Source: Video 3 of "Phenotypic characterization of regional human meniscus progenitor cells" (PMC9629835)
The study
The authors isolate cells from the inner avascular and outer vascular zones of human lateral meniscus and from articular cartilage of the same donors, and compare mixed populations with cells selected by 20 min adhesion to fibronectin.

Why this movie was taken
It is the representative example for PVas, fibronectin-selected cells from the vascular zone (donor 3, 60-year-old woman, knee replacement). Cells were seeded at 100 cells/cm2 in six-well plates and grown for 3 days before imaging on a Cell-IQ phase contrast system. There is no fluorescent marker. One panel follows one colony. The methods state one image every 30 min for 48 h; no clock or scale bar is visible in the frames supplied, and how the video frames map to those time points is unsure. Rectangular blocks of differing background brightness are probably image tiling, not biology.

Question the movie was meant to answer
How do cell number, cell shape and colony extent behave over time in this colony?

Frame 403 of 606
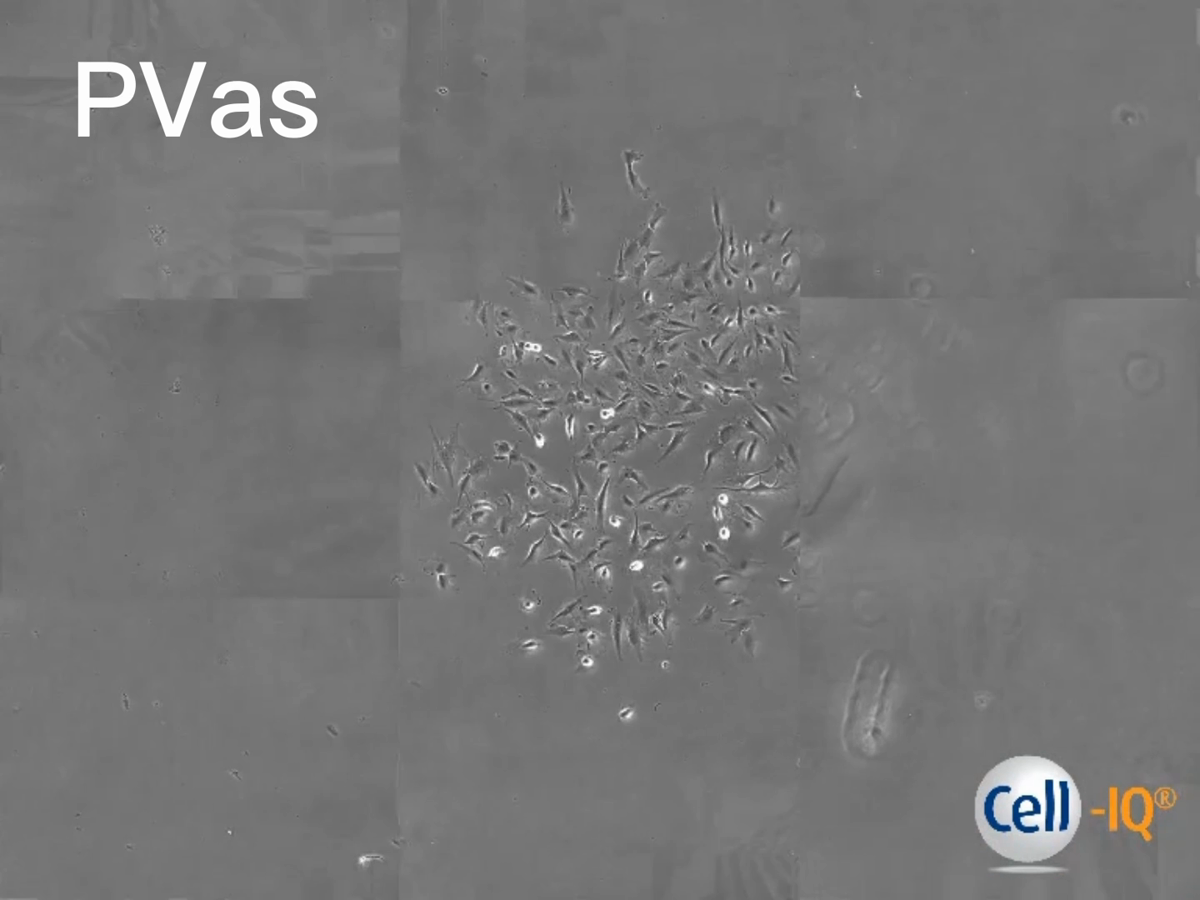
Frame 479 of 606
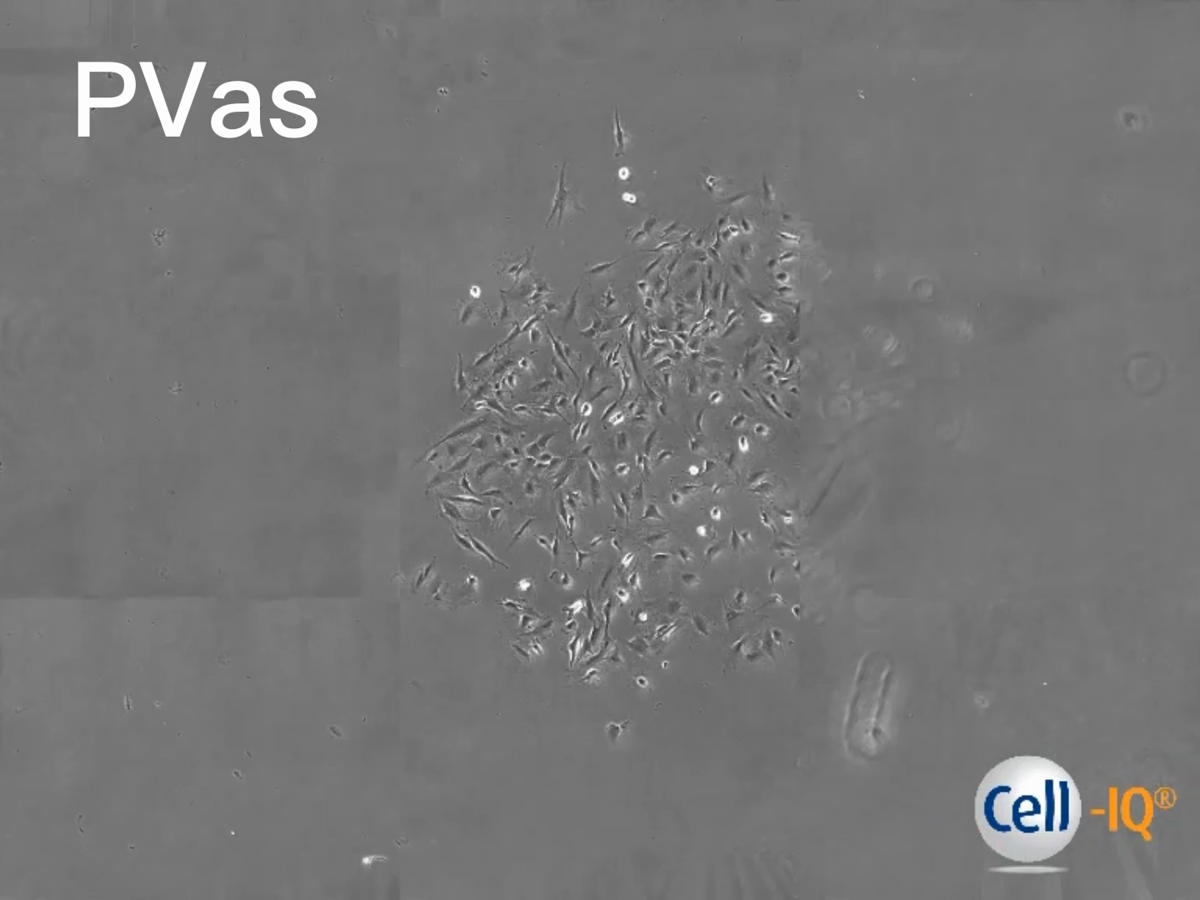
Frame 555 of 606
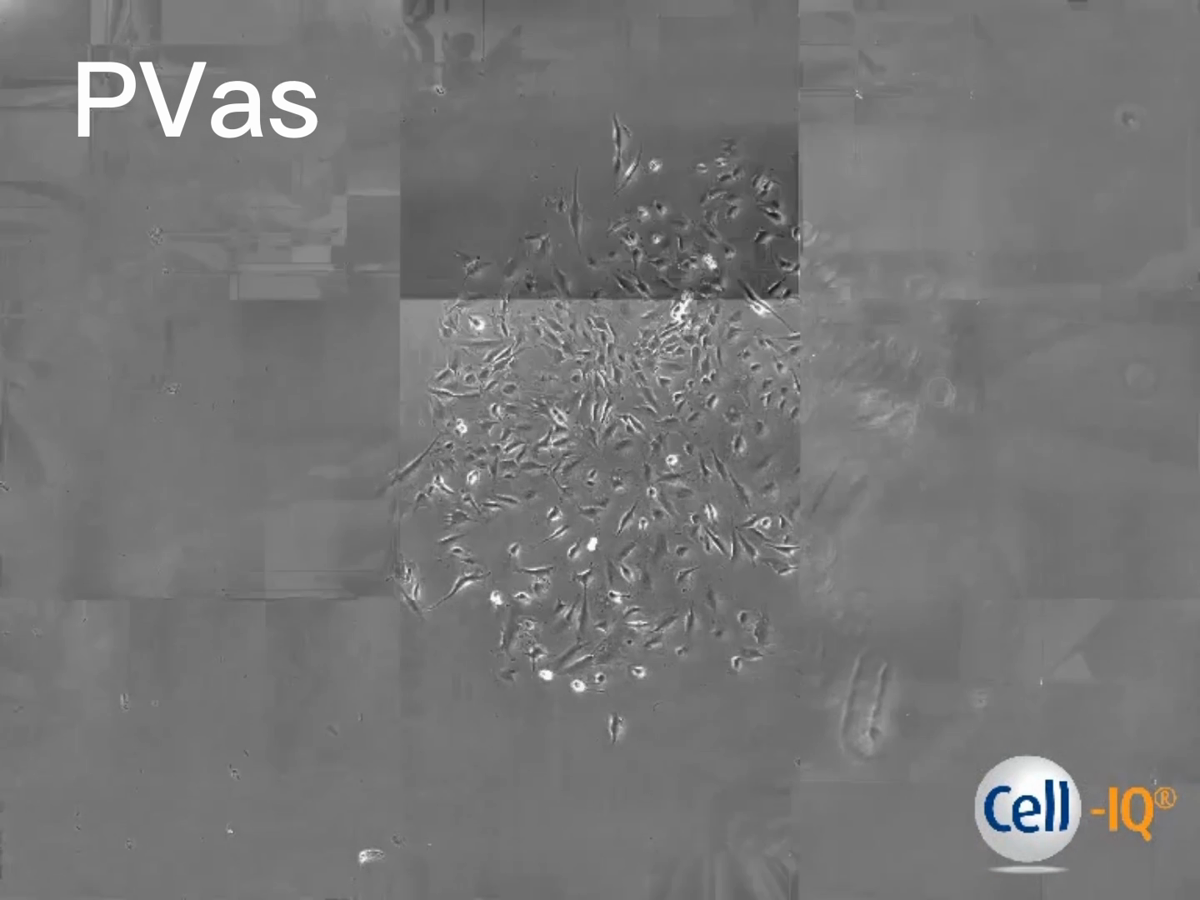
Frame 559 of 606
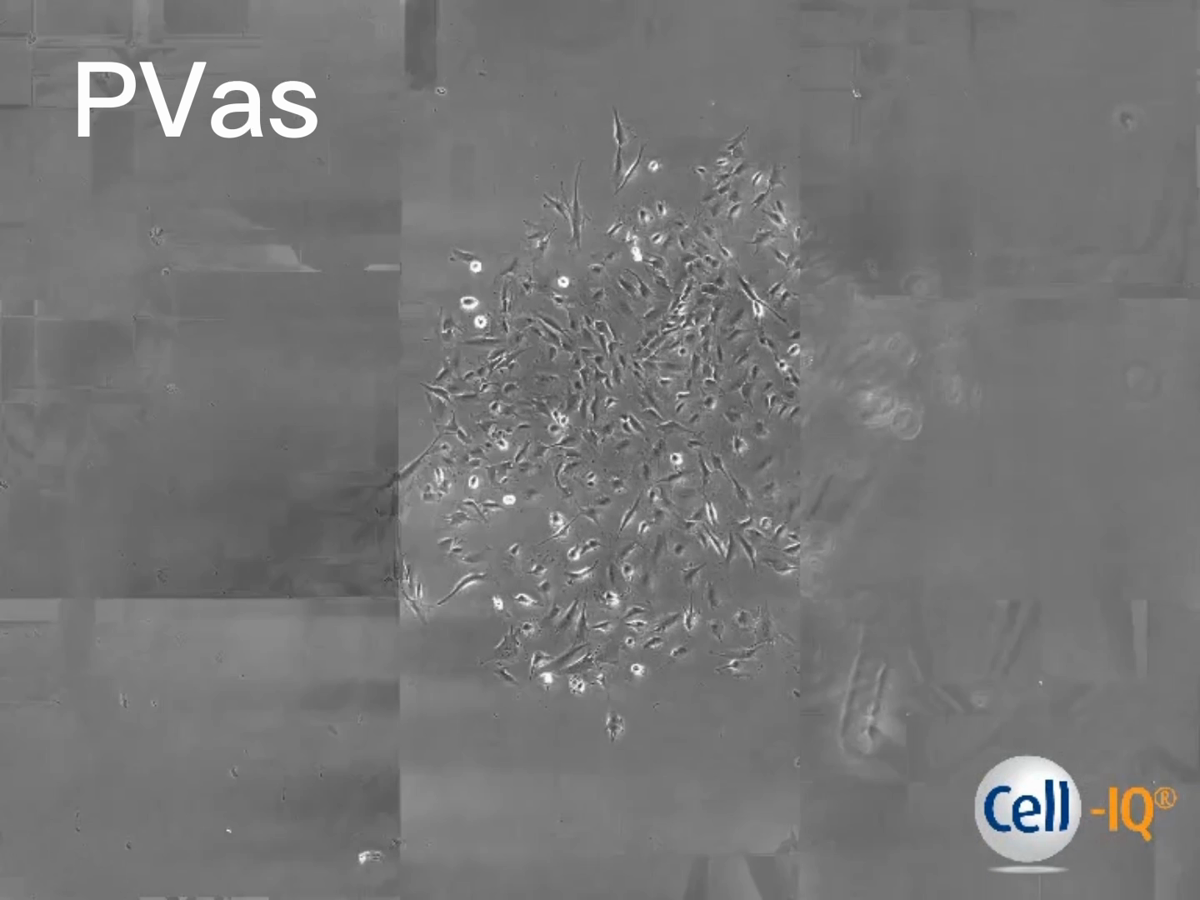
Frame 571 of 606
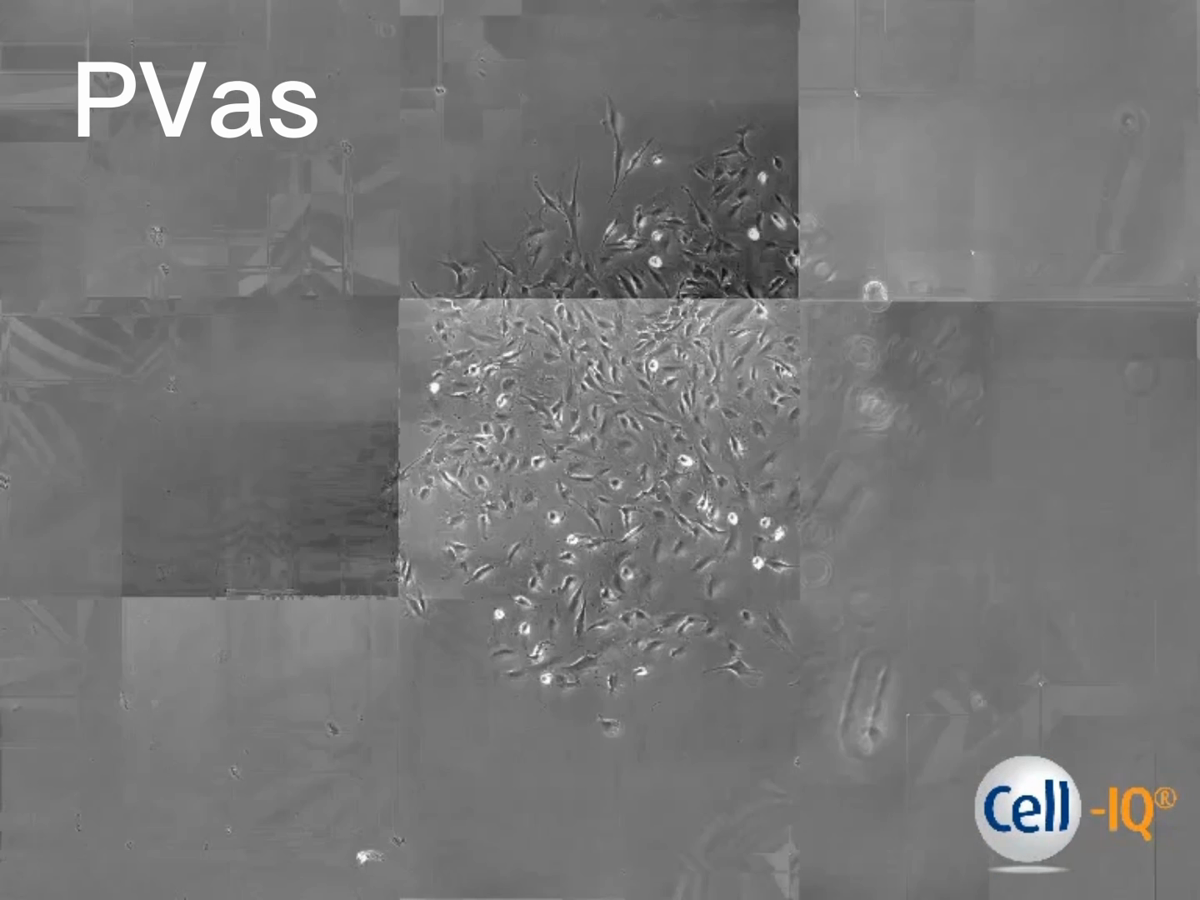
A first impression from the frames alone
Sisters of one division differ at least twofold in cycle length; one cycles about twice as fast as the colony average. Seen (as tracked in the notes): the scout divides at about 365-371. The follower rounds at about 477-485 and is replaced by attached cells, roughly 110 frames after birth. Its sister, the leader, yields no countable daughter by 605, more than 230 frames. The estimated colony counts (about 50 to over 300) imply a mean doubling of roughly 230 frames. Inference: if every cell cycled in about 110 frames the colony would be far larger, so the culture is probably a mix of fast and slow or non-cycling cells, even within one sister pair and on open substrate. Asymmetric fate, inherited variability or chance could each explain it.

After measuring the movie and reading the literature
One sister cell divided; the other did not
In one traced pair of sister cells from a human meniscus colony, one divided again after about 113 video frames while the other was still single at least 234 frames after birth; differences like this between sisters are already known in related cells, and one pair cannot show a cause.

What cannot be tested comes first: there is no marker, one resolved PVas sister pair, and no secure time scale, so neither cause nor hours can be given.

A spindle-shaped cell ahead of the upper margin rounds at frame 365 and is two cells by 373. The follower is kept apart from an approaching neighbour at two-frame steps, rounds at 479-481 and is two bodies by 485: about 113 frames. The leader is still one cell at 605, at least 234 frames old. For this pair, 1 of 1 followed, a difference of at least twofold stands, with the leader censored by the end of the film.

The leader also rounds partly at 509-517, with a smaller bright area than true divisions (86 against 122-135 pixels) and a skirt still attached; four local cells are present before and after. Cells round without dividing elsewhere too, so failed division is possible but not shown.

Whether 113 frames is fast depends on the comparison. By one automatic counter the colony doubles in about 152-162 frames early, 227 over the film and 327 in frames 361-601. The counter misses cells, but a patch check did not show that it misses relatively more at the end, so real late slowing is not excluded. Against a special status, another cell divides within 74-84 frames (1 of 2 complete PVas intervals is shorter). For it, none of three cells born beside the leader at 483-487 divided in 118-120 frames. The claim of twice the colony average is therefore unsettled.

That fast and slow cells coexist is supported by these few cells, including one flat cell undivided for about 400 frames. A twofold sister split repeats in 0 of 2 other movies: one PChs pair differs about 1.3-fold, and PAvas gave no trackable pair.

If the film covers 48 h, 113 frames would be about 9 h, short for human cells; the plotted counts hint at a longer film.

The source paper counts cells per colony; its text passages and figures 1-5 contain no lineage analysis. The nearest opened study traces marrow stromal colonies and already reports fast, slow and non-dividing cells in one clone with correlated sister times; related work agrees. What remains is one anecdotal meniscus pair of a known kind.

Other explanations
(1) Tracking error, the follower being a foreign cell: about 7%. For: a neighbour comes close at 451-459. Against: at 2-frame steps both stay distinct and both later divide.
(2) The leader did divide at 509-521 and a daughter was missed: about 6%. For: it rounds brightly. Against: four cells before and after, smaller bright area (86 against 122-135 px), skirt retained, one body from 539 to 605.
(3) Failed mitosis or cytokinesis in the leader: about 10%. For: rounding about 30 frames after the sister's mitosis, slow re-spreading. Against: incomplete rounding, no double nucleus resolved, and other cells stay round without dividing (one at 171-179; one beside the leader at about 549-605).
(4) Programmed asymmetric fate or a scout-specific state: about 3%. One pair, no marker; the scout mother itself divided.
(5) Spliced or repeated frames: excluded by continuous nonzero frame differences. Tile brightness steps do not change cell outlines.
(2) and (3) would each change the meaning of the contrast; figures are judgements, not measurements.

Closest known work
Nearest: PMC13473582 (opened, passages), lineage tracing of 32 human marrow stromal colonies to generation seven. Same: fast, slow and non-dividing cells within a clone; sister division times analysed, positively correlated but not identical. Differs: marrow, with real statistics. Left as new: one meniscus sister pair, anecdotal.
PMC6447157 (opened, passages): fast, moderate and slow dividers within stromal colonies, senescent cells that keep enlarging. Same kind of heterogeneity; I saw no sister-pair result in the passages read.
PMC5608403 (opened, passages): spontaneously quiescent cells in proliferating cultures; reporter-based, other cell type.
PMC5364389 (abstract opening only): p21 from natural DNA damage decides arrest in the next G1; possible mechanism, untested here.
PMC6303304 (abstract opening only): cycle duration and sister correlations in hundreds of non-adherent cells.
One search for meniscus division heterogeneity found no meniscus lineage study.

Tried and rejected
My first draft said the 'twice the average' claim fails because undercounting grows late; the patch check does not support that, so I now call it unsettled. Round-body counting gave 99 events of at least 4 frames starting in frames 1-242 and 416 in 243-605, contaminated by non-mitotic rounding and split detections; not used. A larger version returned nothing. Textured area as a cell proxy is confounded by crowding. The scout's birth and the third cell's parent could not be fixed. PAvas margin cells were too entangled to pair.

